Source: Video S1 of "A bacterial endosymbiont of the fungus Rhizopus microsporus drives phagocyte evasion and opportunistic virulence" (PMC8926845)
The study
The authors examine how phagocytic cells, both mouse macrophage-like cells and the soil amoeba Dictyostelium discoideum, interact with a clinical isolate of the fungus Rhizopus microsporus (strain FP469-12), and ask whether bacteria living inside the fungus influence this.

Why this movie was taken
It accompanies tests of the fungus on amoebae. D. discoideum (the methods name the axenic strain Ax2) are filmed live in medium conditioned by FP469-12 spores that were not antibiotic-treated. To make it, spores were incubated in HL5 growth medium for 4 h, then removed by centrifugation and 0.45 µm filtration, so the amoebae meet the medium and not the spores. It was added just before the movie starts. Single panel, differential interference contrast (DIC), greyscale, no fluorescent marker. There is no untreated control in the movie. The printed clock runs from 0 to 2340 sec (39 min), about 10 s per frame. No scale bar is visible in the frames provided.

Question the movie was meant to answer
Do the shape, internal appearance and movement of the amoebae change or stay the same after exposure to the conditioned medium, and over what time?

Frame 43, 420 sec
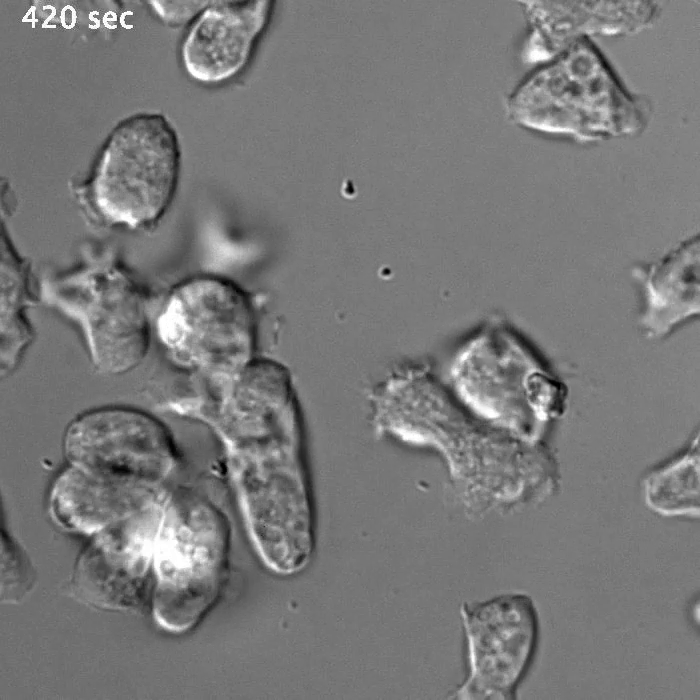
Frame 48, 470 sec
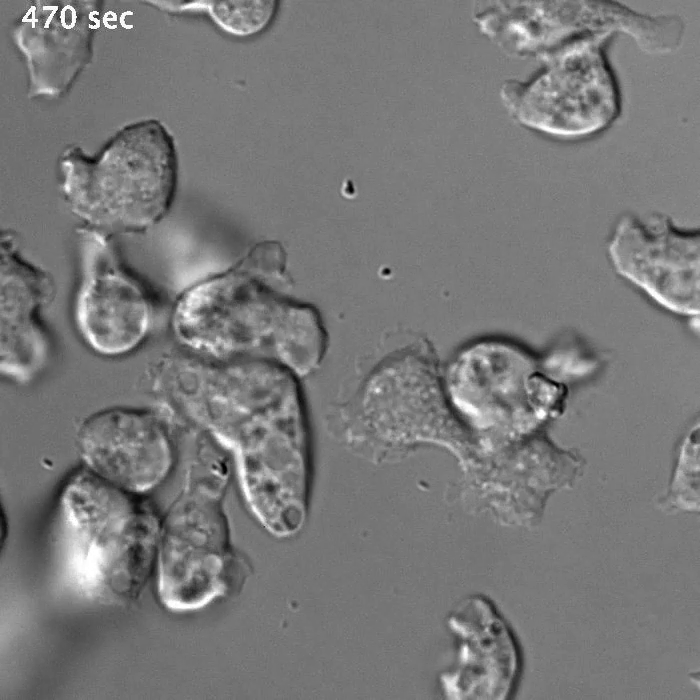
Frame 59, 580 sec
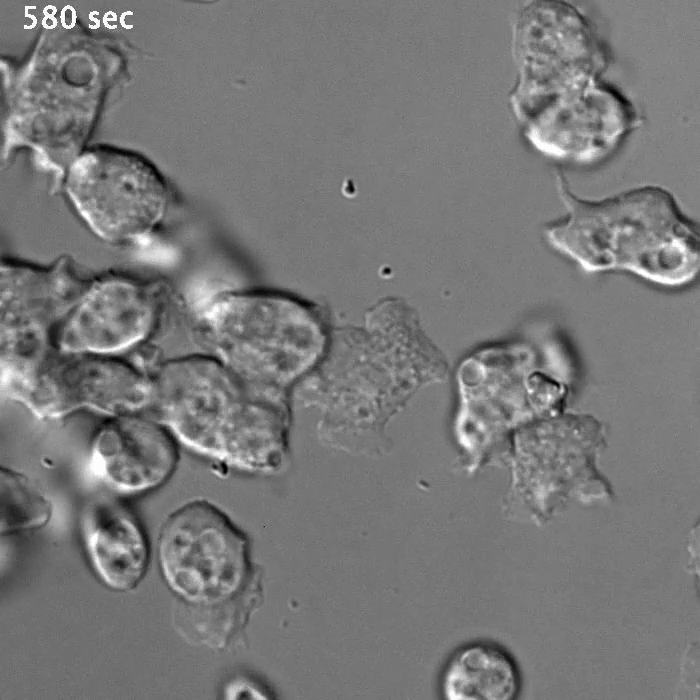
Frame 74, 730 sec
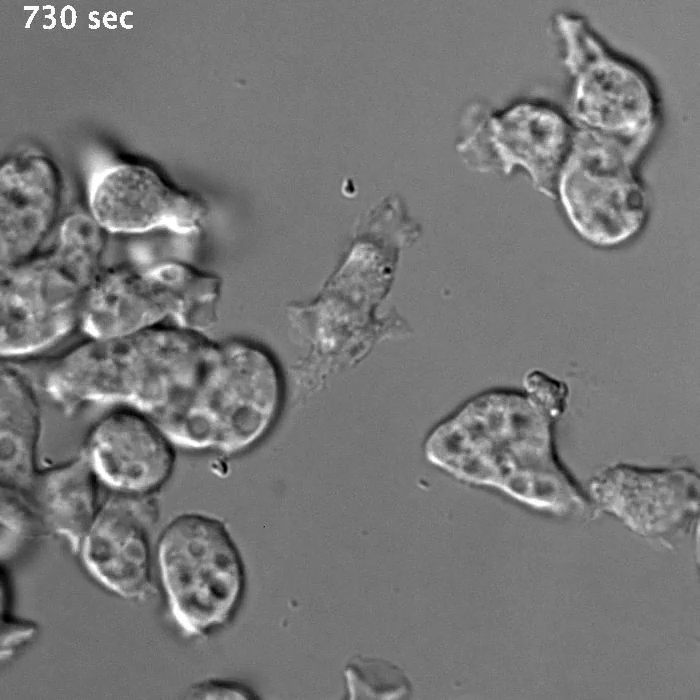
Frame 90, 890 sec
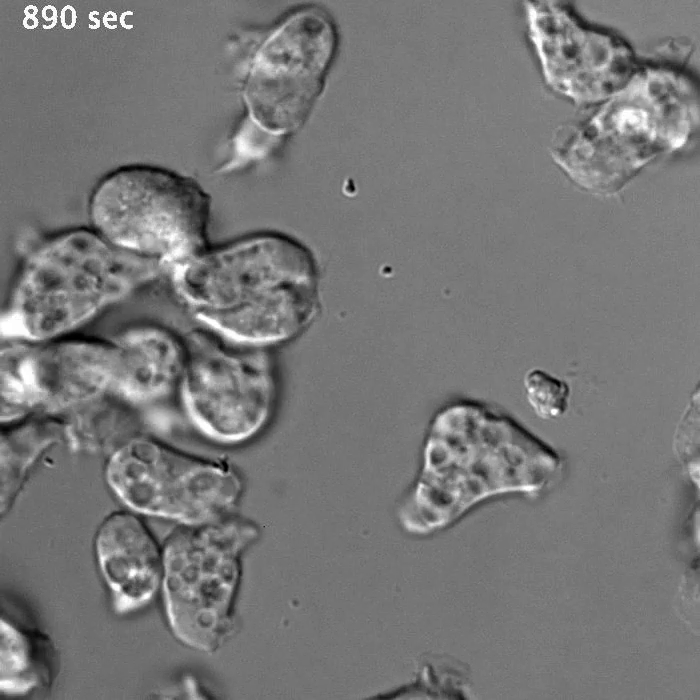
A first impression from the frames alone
Amoebae fill with long-lived fluid compartments while crawling and adhesion stay intact. Seen: mostly granular cells at 0 sec give way to cells crowded with ring-outlined compartments, prominent from about 730 sec and in most cells by 1650 sec. The debris-side cell has few compartments up to about 310 sec, is packed by 730 sec, and stays packed while it spreads, repolarises and crawls. No rounding-up of the population and no lysis is seen. Established: macropinocytic cup formation, pseudopods and rear contraction all need a working actomyosin cortex. Inference: whatever changes probably acts on membrane traffic or water balance downstream of cup formation, not on the actin machinery as a whole. Without a control, fresh medium, handling or osmotic shift could do the same.

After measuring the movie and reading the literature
Most amoebae fill with vacuoles; many keep crawling
In medium in which fungal spores have been grown, most amoebae in the filmed field (15 of 17 counted at about 35 min) come to hold several bubble-like vacuoles while still changing shape, and often crawling, which is what the paper already reports; the movie has no untreated control, so it does not show the cause.

The tests that would settle cause cannot be run: there is no untreated or cured-spore movie, z-stack or marker. What follows concerns one field of one movie, and its main result is already in the source paper.

Seen. Clear round compartments build up inside most amoebae in view. By eye and not blind, 2 of 23 cells hold several at the start, 11 of 18 at 730 s and 15 of 17 at 2070 s. In shuffled patches scored before unsealing, 2 of 9 scorable patches were vacuolated at the start and 7 of 8 near the end. Dark-blob area rises from about 0.07 to 0.11 of the cell interior, with dips. Vacuolated cells remain active: of nine followed, nine changed shape and about five clearly moved off, while about four stayed roughly put. The debris cell fills by frame 74 and leaves by frame 86. Adhesion was not measured.

Against. Patches at 400-520 s show no rise, and pooling all later blocks loses significance (p = 0.24). My first detector showed no rise, and single-cell readouts are noisy. Nearly half the first-frame cells were unclear. Some cells are vacuolated at time 0, and at least one stays granular to the end, with a tracking gap. One compartment was followed for only about 100 s, so 'long-lived' fits the packed state, not single vacuoles. Focus contributes to ring contrast.

Interpretation: partly supported. Active, vacuole-filled cells argue against general failure of the actin cortex. The paper adds that fluid uptake is normal (Fig 3D) while proteolysis and killing fall only with the endosymbiont (Fig 4A, B). This fits faulty compartment maturation, as in PIKfyve-deficient Dictyostelium, although the conditioned medium needs no pre-treatment (Fig S3B). Yeast uptake falls 41%, so 'downstream of cup formation' is too simple. Water balance, spent medium and handling remain untested for vacuolation.

Source and novelty. The text says amoebae still protrude and migrate while they 'immediately started accumulating prominent swollen vacuoles', titles the video accordingly and infers disturbed trafficking; Fig 3B marks both features. PMC6382210 is the nearest other paper opened. Only counts and cell-to-cell unevenness are left, and the unevenness rests mainly on one cell.

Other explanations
(a) Handling or generic spent-medium effect (pH, ammonia, depleted nutrients), about 17%. For: no control, and 2 of 23 cells already vacuolated at time 0. Against, indirectly: cured-spore medium leaves growth, proteolysis and killing near control.
(b) Osmotic shift or contractile vacuole swelling, about 15%. For: onset within minutes in some cells. Against: many vacuoles coexist and no fill-and-discharge cycle recognised in the 1 cell viewed at every frame. A search for 'osmol' in the article plus supplement gave no passage.
(c) Focus, flattening or cell turnover through the field, about 8% as the main cause. For: ring contrast flips with focus, fine contrast rises with time, and flat cells look granular early and late. Against: a rise by eye within 1 followed cell and survival of the trend after adjusting for coverage.
(d) PIKfyve-like block, a subtype of the best explanation. For: same phenotype. Against: apilimod cells were pre-treated for 2 h because the defect is hydrolase delivery, whereas conditioned medium blocks proteolysis without pre-treatment, and pre-treatment adds nothing.
(e) Microtubule toxin: disfavoured; arrays intact in Fig 4C-E.

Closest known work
Nearest: PMC8926845 (source, opened): same finding, same movie and nearly the same inference. Left as new: only counts and the unevenness between cells.
PMC6382210 (opened): PIKfyve loss or apilimod in Dictyostelium in HL5 gives swollen macropinocytic vesicles with defective proteolysis and killing. Same phenotype; a defined lesion, not a fungal factor.
PMC10309190 (opened): PIKfyve reaches macropinosomes and phagosomes within 60 s; apilimod removes the lipid reporter within 10 min. Shows that a minutes timescale is possible; no fungal medium.
PMC9600703 (opened): rhizoxin from another R. microsporus endosymbiont rounds and kills a different amoeba; different toxin and outcome.
PMC7262877 (search abstract only): copine A loss gives enlarged contractile vacuoles in water; relevant to the water-balance rival.
PMC4482420 (search abstract only): ammonia-enhanced VacA vacuolation in gastric cells; analogue of the weak-base rival.

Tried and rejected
Laplacian blob count: gave 426 'blobs' in frame 1, the highest of the four frames, by firing on granules and edges; it showed no rise and was replaced by a Hessian dark-blob test. Single-cell disc readout: too noisy alone; the granular cell reads up to 0.14 when tilted or blurred, and the packed debris cell only 0.09 at frame 92. Mask turnover: piled cells merge and granular cells are included, so it is not a crawling speed; nine vacuolated cells were therefore followed by eye. Searches for supernatants that vacuolate Dictyostelium gave no closer case than the source.

